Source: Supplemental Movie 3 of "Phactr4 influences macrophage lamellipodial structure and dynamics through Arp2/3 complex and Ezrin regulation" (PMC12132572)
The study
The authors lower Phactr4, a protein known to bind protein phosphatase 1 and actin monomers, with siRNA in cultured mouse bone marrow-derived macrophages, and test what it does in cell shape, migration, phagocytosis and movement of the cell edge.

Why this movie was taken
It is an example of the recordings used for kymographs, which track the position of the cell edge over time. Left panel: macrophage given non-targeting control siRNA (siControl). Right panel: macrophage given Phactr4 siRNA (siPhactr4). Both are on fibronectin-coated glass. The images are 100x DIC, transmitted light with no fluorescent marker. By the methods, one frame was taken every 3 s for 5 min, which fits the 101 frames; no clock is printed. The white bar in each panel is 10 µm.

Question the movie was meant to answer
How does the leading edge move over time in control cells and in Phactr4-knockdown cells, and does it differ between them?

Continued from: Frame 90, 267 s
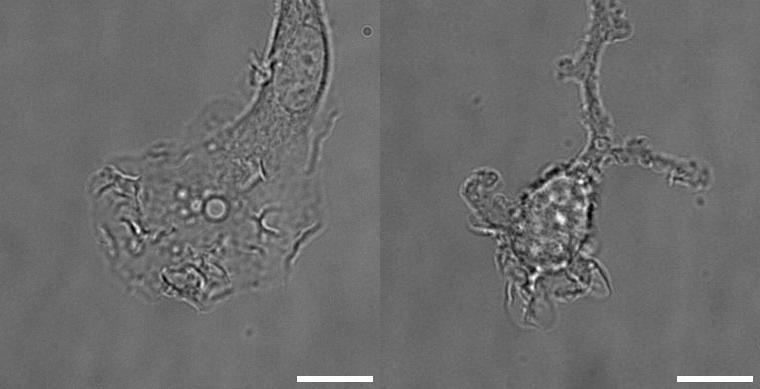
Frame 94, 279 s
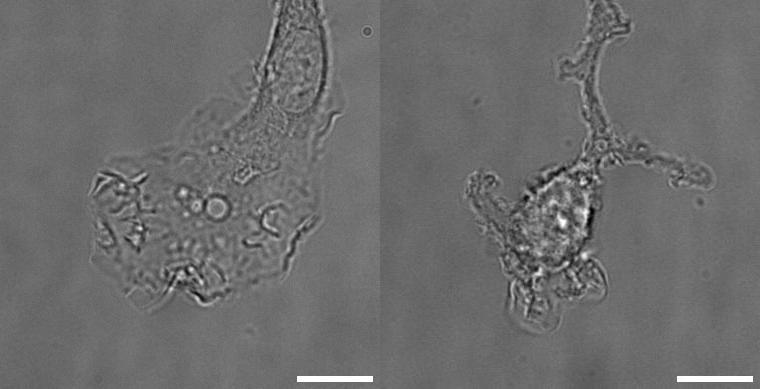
Both macrophages are starting thin sheet beside standing ruffles, and the control cell gains slightly more ground. From about 273 s its lower front pushes a thin veil about 1-1.5 µm out, probably from renewed actin assembly, while the neighbouring crumpled cup condenses into a steep, bent ridge. The scalloped corner's folds sharpen right at the rim, which slips in slightly. A C-shaped dorsal ruffle near the opposite flank curls further without closing. The ruffle at the neck subsides while the thin veil along the concave border persists, and the clear oval stays unchanged.

In the knockdown cell, the rounded front lobe gains only about 0.5 µm at its tip and widens slightly as wrinkles multiply inside it, so new membrane is folding nearly as fast as it spreads. The spike at the side lobe's base collapses by 273 s, and the folded lobe's rim rounds off without advancing. The body's front border blurs again, so its sharpening was brief. The ring where the processes meet persists, slightly favouring a vesicle.

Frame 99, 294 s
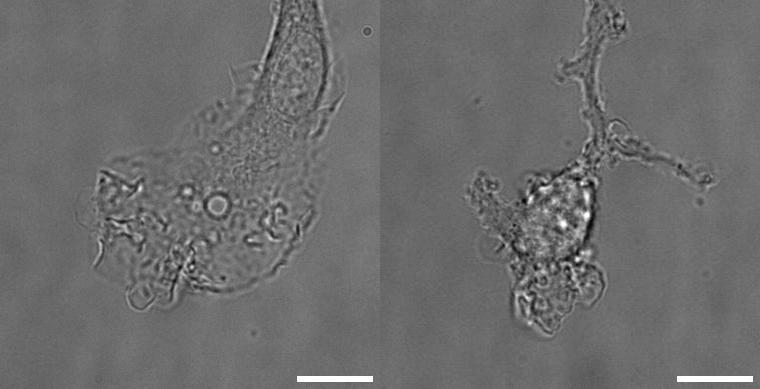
Both macrophages start thin sheet in several places while older protrusions fold. In the control cell, a faint veil spreads roughly 1.5 µm beyond the scalloped side from about 285 s, and the recess between the lower front and opposite flank fills into one smooth arc, probably through renewed actin assembly. The lower front's thin veil instead rounds into a small lobe with a folded rim and gains little. The bent ridge beside it straightens, then breaks up, and the C-shaped ruffle fragments, so it did not become a macropinosome. Thin flaps rise on both sides of the neck by 291 s; the clear oval is stable.

In the knockdown cell, the front lobe loses its rounded rim by 288 s and narrows into a wrinkled point, yet that tip still gains about 0.5-1 µm, so folding has not stopped its advance. Wrinkled sheet partly fills the cleft beside it. New veils, each about 1.5-2 µm, appear beside the side lobe's base and where the narrow processes meet. Reduced Phactr4 still permits initiation here, but these protrusions remain narrow; one cell per condition cannot attribute that to knockdown.

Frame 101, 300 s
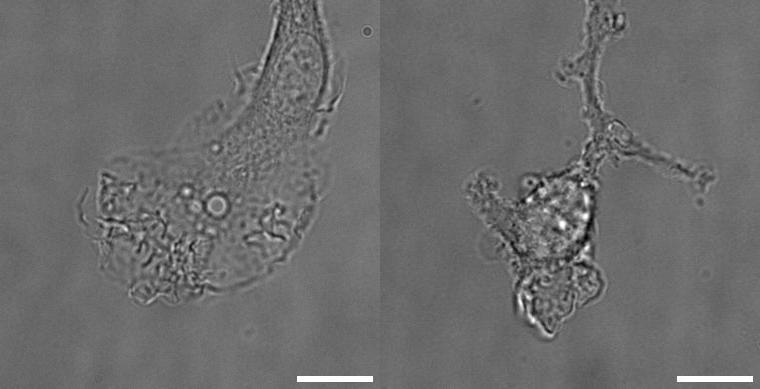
Both macrophages end the recording still turning freshly extended sheet into folds. In the control cell, the faint veil beyond the scalloped side lifts into a curved, steep fold by 300 s, so it probably never gripped the fibronectin firmly. The small lobe at the lower front crumples and slips in by under 1 µm, and the ridge beside it breaks into fine ruffles. The clear oval remains stable. The nucleus has moved about 6 µm toward the lamella since the first minute, although the lower front stands within about 1 µm of where it began.

In the knockdown cell, one side of the pointed front sharpens into a steep ridge without advancing. The spike at the side lobe's base collapses, while the faint veil beside it persists. A small rounded bud, bleb or looped ruffle, becomes distinct on the body margin, and the loop where the processes meet draws in to an oval.

Across five minutes, both edges cycled through protrusion and withdrawal, the knockdown cell over narrower, more divided sectors. Its main front went out about 4 µm, came back, and ends about 4 µm out again. Whether Phactr4 loss causes such differences, or alters protrusion speed or persistence, needs kymographs from many cells.

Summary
Macrophages advance by assembling branched actin at the front; rearward flow, contraction and lost grip turn that sheet into ruffles. Both cells ran this cycle throughout, with sectors usually switching between spreading and folding within tens of seconds.

The control cell kept a broad lamella, about 30 µm wide. Its sectors moved about 2-4 µm out and back, with little net change at the lower front. From about 65 s its probable nucleus slid steadily toward the lamella. A lens-shaped ruffle rounded into a clear oval by about 186 s that persisted to 300 s, probably a macropinosome. The concave border drew in about 1.5 µm from 150 to 240 s, then thinned as a faint veil spread beyond it.

The knockdown cell stayed compact, with a narrow front, a side lobe and two persistent processes. Its front advanced 4-5 µm by 60 s in two steps with a pause between, held until about 110 s, returned to its start by 165 s, and ended as a point about 4 µm out. Its body moved only about 1.5 µm.

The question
The movie answers this partly. In both cells the edge alternates between protrusion and retraction, so reduced Phactr4 did not block lamellipodium initiation here. The clear difference is spatial: the control spreads along a broad fan (0, 240 s), whereas the knockdown protrudes from small, separate sectors (75, 300 s). Another Phactr4-siRNA cell, vehicle-treated in Supplemental Movie 5, is also compact and lobed.

Timing is less clear. The knockdown's main front made one slow excursion lasting nearly three minutes, while some control flank sectors went out and back every 50-100 s; other knockdown sectors were also quick. The distances overlap: the control's corners also withdrew about 2.5 µm (75-108 s) and 4 µm (165-210 s). Edge speeds over 15 s averaged about 2.4 and 2.5 µm/min. With one cell per condition, knockdown level not shown, and faint rims that can escape tracing, no difference in speed, frequency or persistence can be claimed.

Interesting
1. The control cell's probable nucleus is almost still for the first minute, then moves about 6 µm toward the lamella by 300 s, at roughly 1.5 µm/min, while the front stays nearly in place. Rear contraction may be moving the body independently of edge advance. Confidence is high in the movement, low in the cause; labelled nuclei with myosin inhibition would test this.

2. The control oval narrows by a quarter to a third between about 200 and 265 s, then holds its size. Macrophage macropinosomes are known to shrink osmotically as sodium and chloride leave (PMC9630563), which fits. The older vesicles also shrink or fade, but the largest stays separate beside the oval, so fusion is an unlikely origin. Fluorescent dextran pulses and a membrane marker would test sealing.

3. The knockdown cell's two processes stay extended while their tips and side spikes keep remodelling. They may be stalled tails that still assemble actin. Control cells in Supplemental Movie 1 also carry long, narrow processes, so these need not reflect knockdown. Confidence in their persistence is high, in its cause low. Longer imaging of many cells, with LifeAct, paxillin and myosin markers plus siRNA-resistant Phactr4 with or without PP1 binding, would test this.

